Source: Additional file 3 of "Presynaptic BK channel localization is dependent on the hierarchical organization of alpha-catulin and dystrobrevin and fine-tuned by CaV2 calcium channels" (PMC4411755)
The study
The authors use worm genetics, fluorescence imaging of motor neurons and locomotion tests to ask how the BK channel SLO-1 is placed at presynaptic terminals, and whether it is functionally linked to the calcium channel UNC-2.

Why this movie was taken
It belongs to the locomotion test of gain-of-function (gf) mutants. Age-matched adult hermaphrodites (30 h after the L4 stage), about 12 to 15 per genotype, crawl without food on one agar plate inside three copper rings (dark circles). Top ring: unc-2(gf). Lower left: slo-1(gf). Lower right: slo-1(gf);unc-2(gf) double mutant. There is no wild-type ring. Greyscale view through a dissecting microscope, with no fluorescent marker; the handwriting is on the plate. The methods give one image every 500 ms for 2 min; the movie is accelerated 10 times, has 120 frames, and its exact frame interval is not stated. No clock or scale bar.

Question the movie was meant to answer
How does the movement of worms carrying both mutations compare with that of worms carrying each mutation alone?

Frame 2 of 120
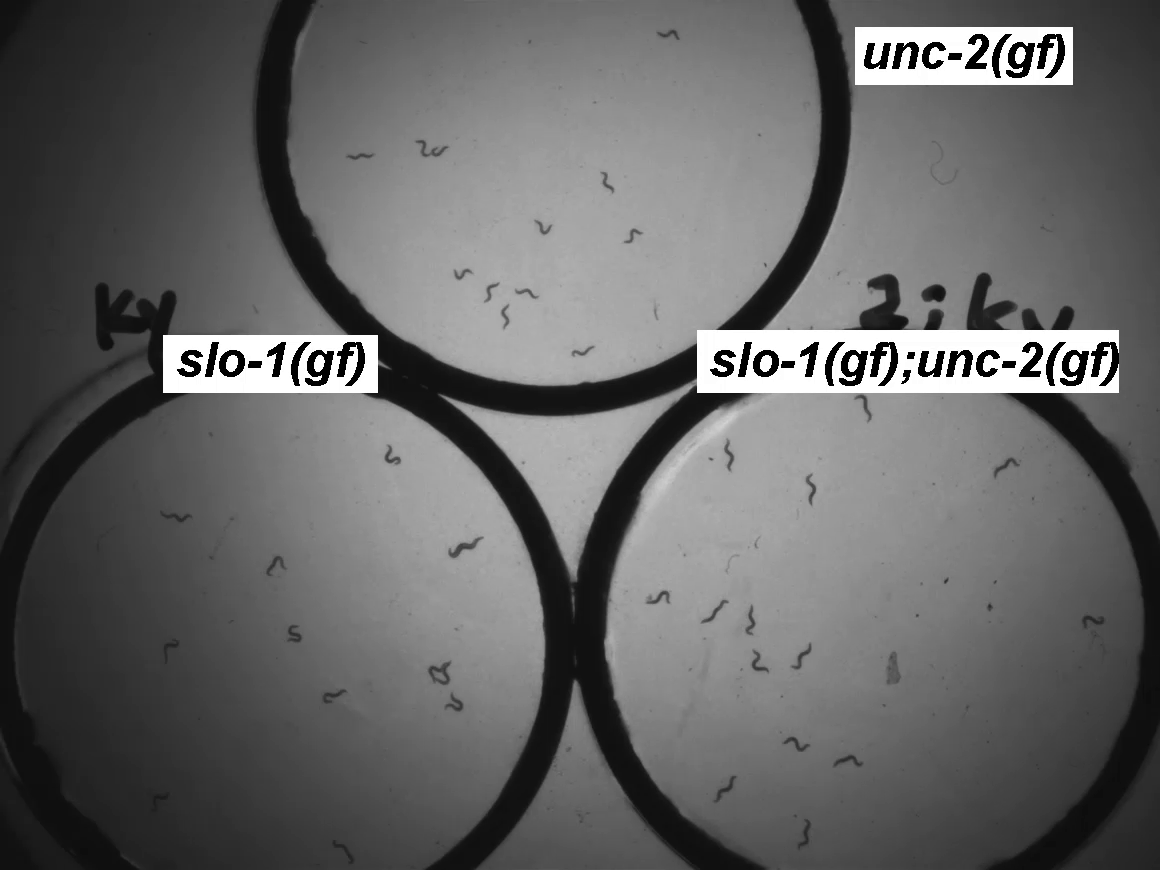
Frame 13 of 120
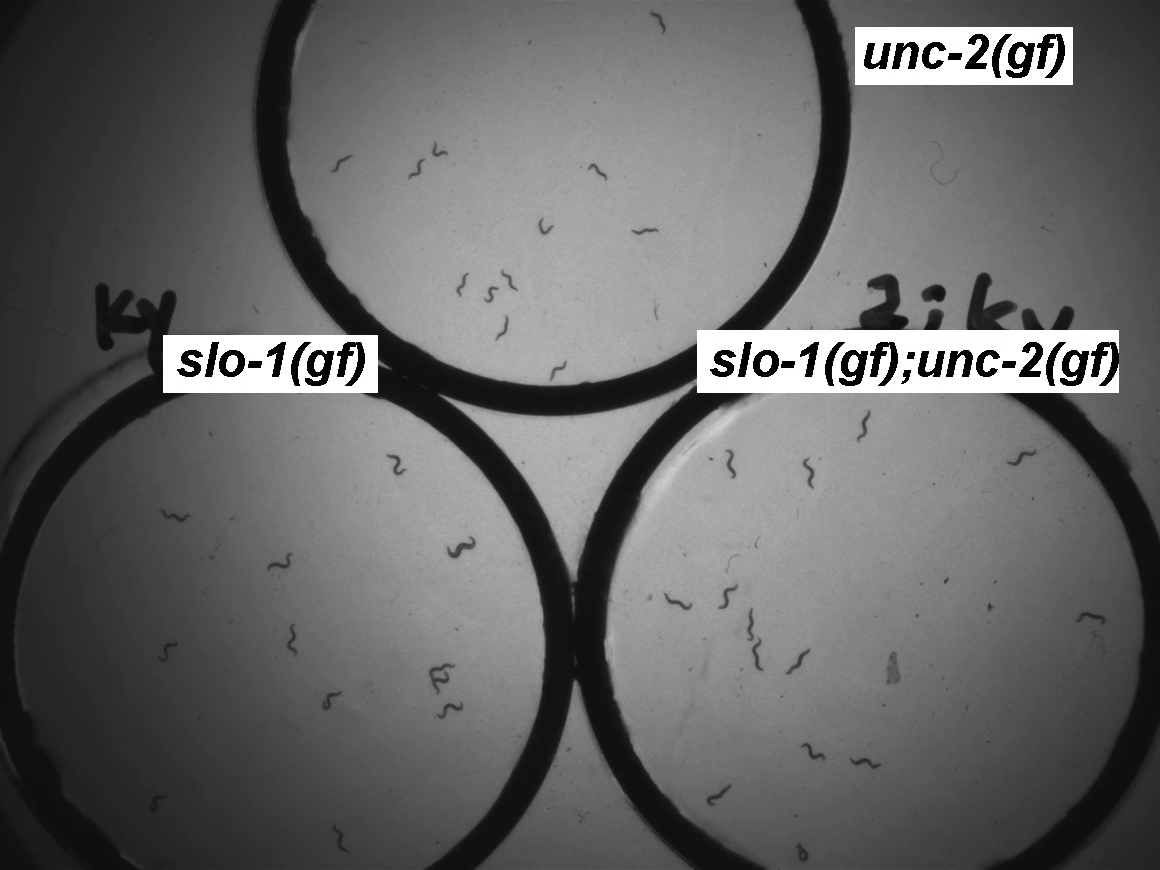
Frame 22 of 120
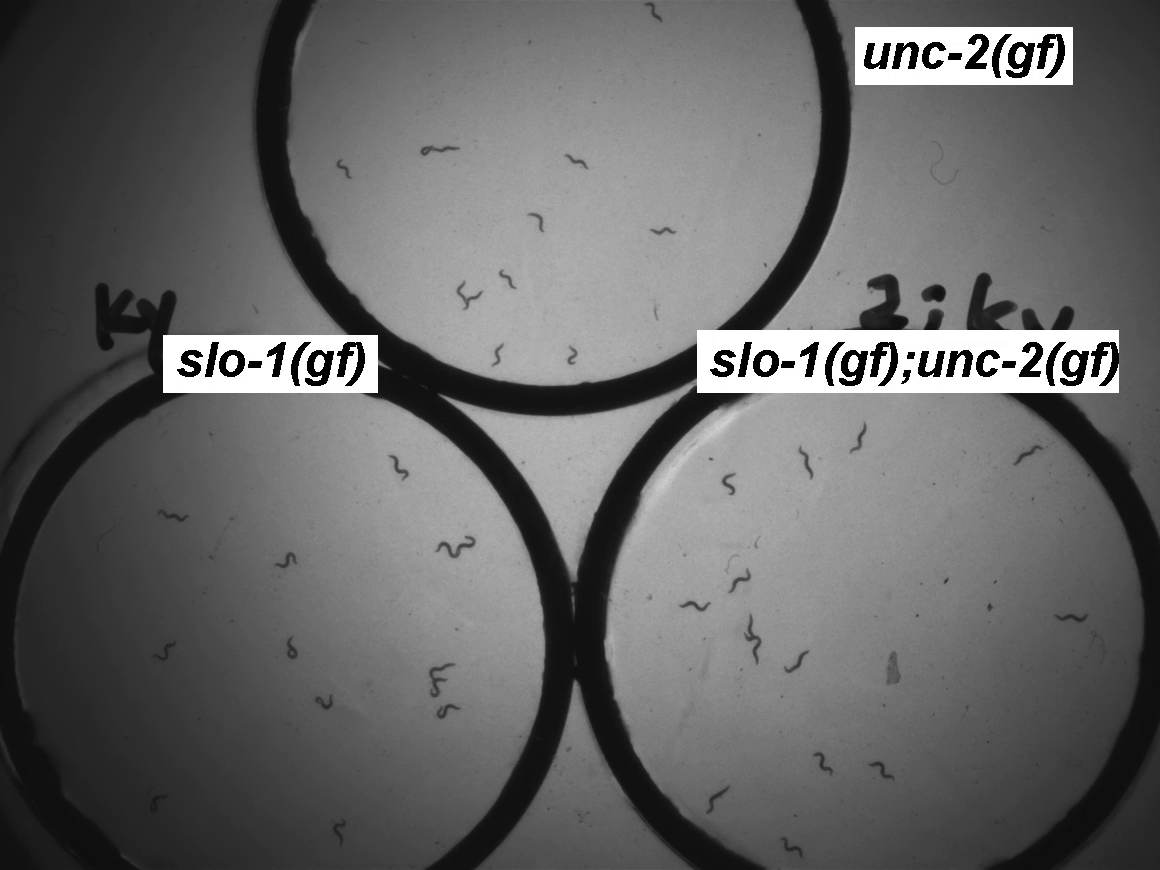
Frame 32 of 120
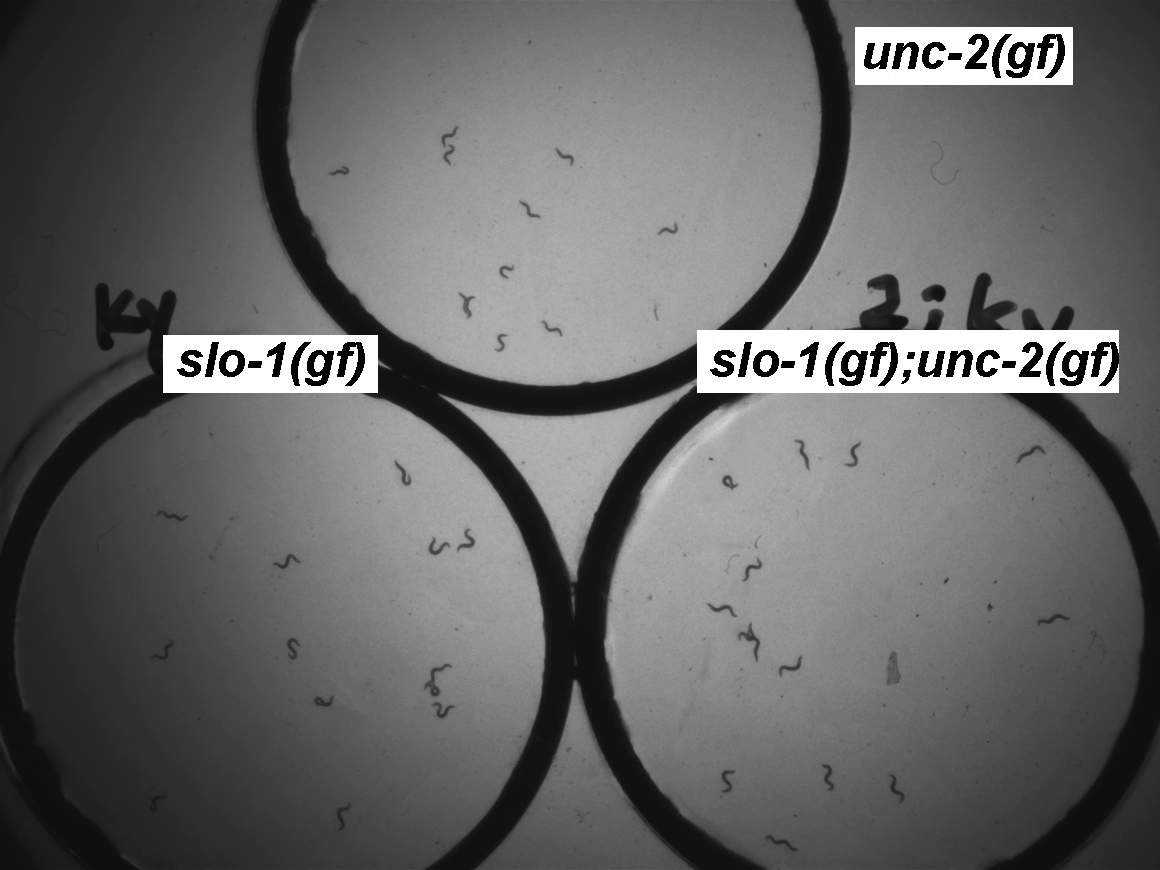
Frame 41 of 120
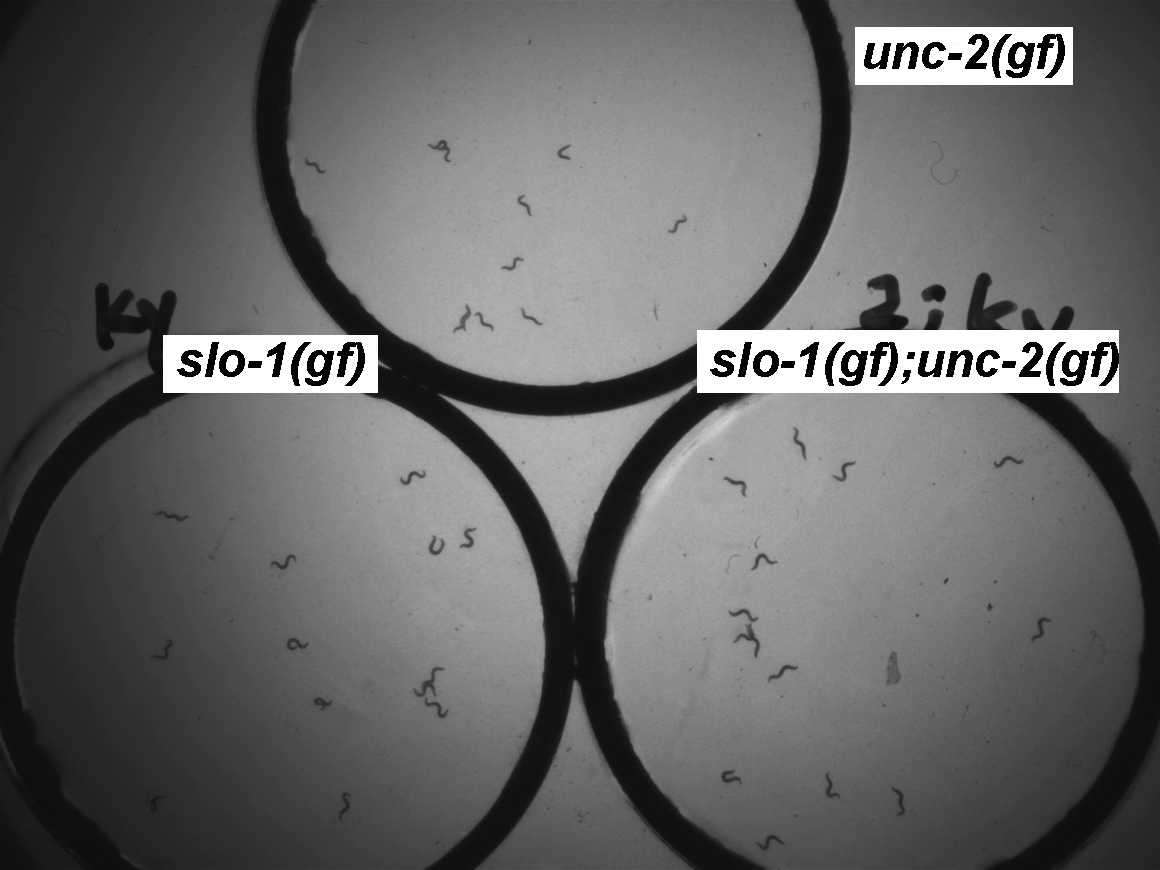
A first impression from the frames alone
Overactive SLO-1 nearly removes the doubling back of unc-2(gf) worms while leaving much of their propulsion. Seen: unc-2(gf) worms often retrace their track (29 of 113 worm-intervals in the notes), whereas double mutants almost never do (2 of 129) and crawl in smooth arcs, at roughly four-fifths of the unc-2(gf) absolute speed. Known: an unc-2(gf) strain reverses far more often than wild type (PMC6713474). Inference: direction switching is more sensitive to SLO-1 than propulsion is, so command interneurons and motor neurons may balance the two channels differently. The double mutant would then be more than a midpoint on one scale of release. A simpler reading is that slower worms are scored as doubling back less often.

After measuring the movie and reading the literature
Overactive BK channel nearly ends worms' doubling back
In one movie, worms with an overactive calcium channel keep backing up along their own track; worms that also have an overactive BK potassium channel almost never do so away from the wall (1 switch of direction against 31), even at matched speed, although they crawl about twice as fast as worms with the BK mutation alone.

What is missing comes first: there is no wild type, no second plate, no head-tail identity and no cell-specific test. The movie therefore supports a behavioural difference in these worms, not a cause.

The difference itself is clear. Worms with an overactive CaV2 channel, unc-2(gf), draw broken tracks with cusps where they back along their own path; worms that also carry overactive BK draw long smooth arcs. Scoring movement along the body, unc-2(gf) gave 31 direction switches in 1101 worm-frames (13 of 15 track fragments) and the double 7 in 1252 (5 of 16). Away from the wall it is 31 in 878 against 1 in 962.

Slowness does not explain it. At equal local speed the ratio is about six, and 90 of 99 short reversals inserted into double tracks were found.

Three measurements narrow the claim. Near the wall the contrast is only about two-fold (by subtraction), so the double can back. Long reversals differ little per distance (12-px cut, p=0.12-0.22), so mainly short, frequent backing is lost. And slo-1(gf) alone, although rare in open agar (1 in 669 frames), switches more than the double when it is moving (3 in 208 against 3 in 995) and is near unc-2(gf) per distance. The double is thus not simply slo-1(gf)-like, though slo-1(gf) counts are very small.

The first reader's speed needs correction: the double runs at 0.64, 0.83 or 0.99 of unc-2(gf) over one, five or twenty frames, because unc-2(gf) worms undo their own progress. Along the body it is 0.73, or 0.55 per body length. It regains 40-60% of the gap above slo-1(gf).

The source paper plots only average speed. Each half is known: unc-2(gf) reverses about six-fold more than wild type, slo-1 loss raises reversals, and in ablated worms the two channels act oppositely on backing. That slo-1(gf) reduces unc-2(gf) switching is expected. What remains new is the count in the double, and that switching falls further than speed. By contrast, unc-80 mutation does not remove shuttling of another unc-2(gf) allele.

A split between command interneurons and motor neurons is not shown: A motor neurons can generate backing, and one scale of excitability with a steep reversal threshold fits as well. Without wild type the double may merely be normal. The test is head-resolved tracking with wild type, then slo-1(gf) restricted to A motor neurons or AVA.

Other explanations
1. Slower worms are scored as doubling back less. Against: ratio about 6 in speed strata; 12 in 433 against 1 in 600 frames in fragments matched per body length; 90 of 99 injected reversals detected. About 0.05 as main cause.

2. One scale of release with a steep threshold for reversal: a midpoint worm would regain speed but not shuttling. For: zf35 heterozygotes are intermediate in reversals (33 against 43 and 6.8 per 3 min). Not excluded by anything measured here. About 0.45.

3. The double is simply near wild type, which also backs rarely. For: wild-type speed is similar or higher. Against, weakly: 1 switch in 962 open-agar frames looks low beside published 6.8 reversals/3 min, but food and frame interval differ. Untestable without wild type; overlaps rival 2.

4. Plate, ring or size effect. Against: 13 of 15 unc-2(gf) fragments switch and the effect holds in open agar; short body is a known zf35 trait. No plate replicate. About 0.08.

5. Tracking, masking or splice artefact. Against: visible in strips, no drift, frame 1 excluded. For: masked coils and one clump of double mutants could hide some switches, but not about 30. About 0.03.

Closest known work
Nearest: PMC6713474 (opened at passages): unc-2(zf35gf) continually switches direction, 43.1 against 6.8 reversals/3 min on food; short body. Same: the unc-2(gf) half. Differs: passages found show intragenic suppressors, no slo-1(gf) double.

PMC3072372 (opened): slo-1(js379) null has more reversals off food, rescued by slo-1. Same: SLO-1 holds reversals down. Differs: loss of function, no unc-2(gf).

PMC8966088 (opened): in ablated worms unc-2(gf) raises and slo-1(gf) modestly lowers backing velocity. Same: opposite actions in the backward circuit. Differs: single mutants in the passages read; velocity, not switching.

PMC5780044 (opened): unc-2(hp647gf) shuttles; UNC-2(gf) in A motor neurons rescues their oscillation; unc-80;unc-2(hp647gf) still shuttles (unpublished data cited there, another unc-2 allele). Contrasts with the slo-1(gf) double here.

PMC6945035 (search result only): UNC-80 acts in interneurons for reversals.

PMC4411755 (source, opened): speed of the same double only.

Left as new: the count of direction switches in the slo-1(gf);unc-2(gf) double, and its mismatch with speed.

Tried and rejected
Time direction from leading/trailing-end brightness: no consistent asymmetry, so forward and backward runs are not labelled. Rates per minute: rejected, frame interval uncertain (120 frames against 240 expected). Slow speed as the cause: rejected. Long reversals only: difference weakens. 'Four-fifths of the speed': true only at one lag; range 0.55-0.99. 'The double equals slo-1(gf) in switching': withdrawn, because in moving frames slo-1(gf) switches more than the double (3 in 208 against 3 in 995, p=0.006), on few events. Fragments are not identified worms, so p values are approximate.

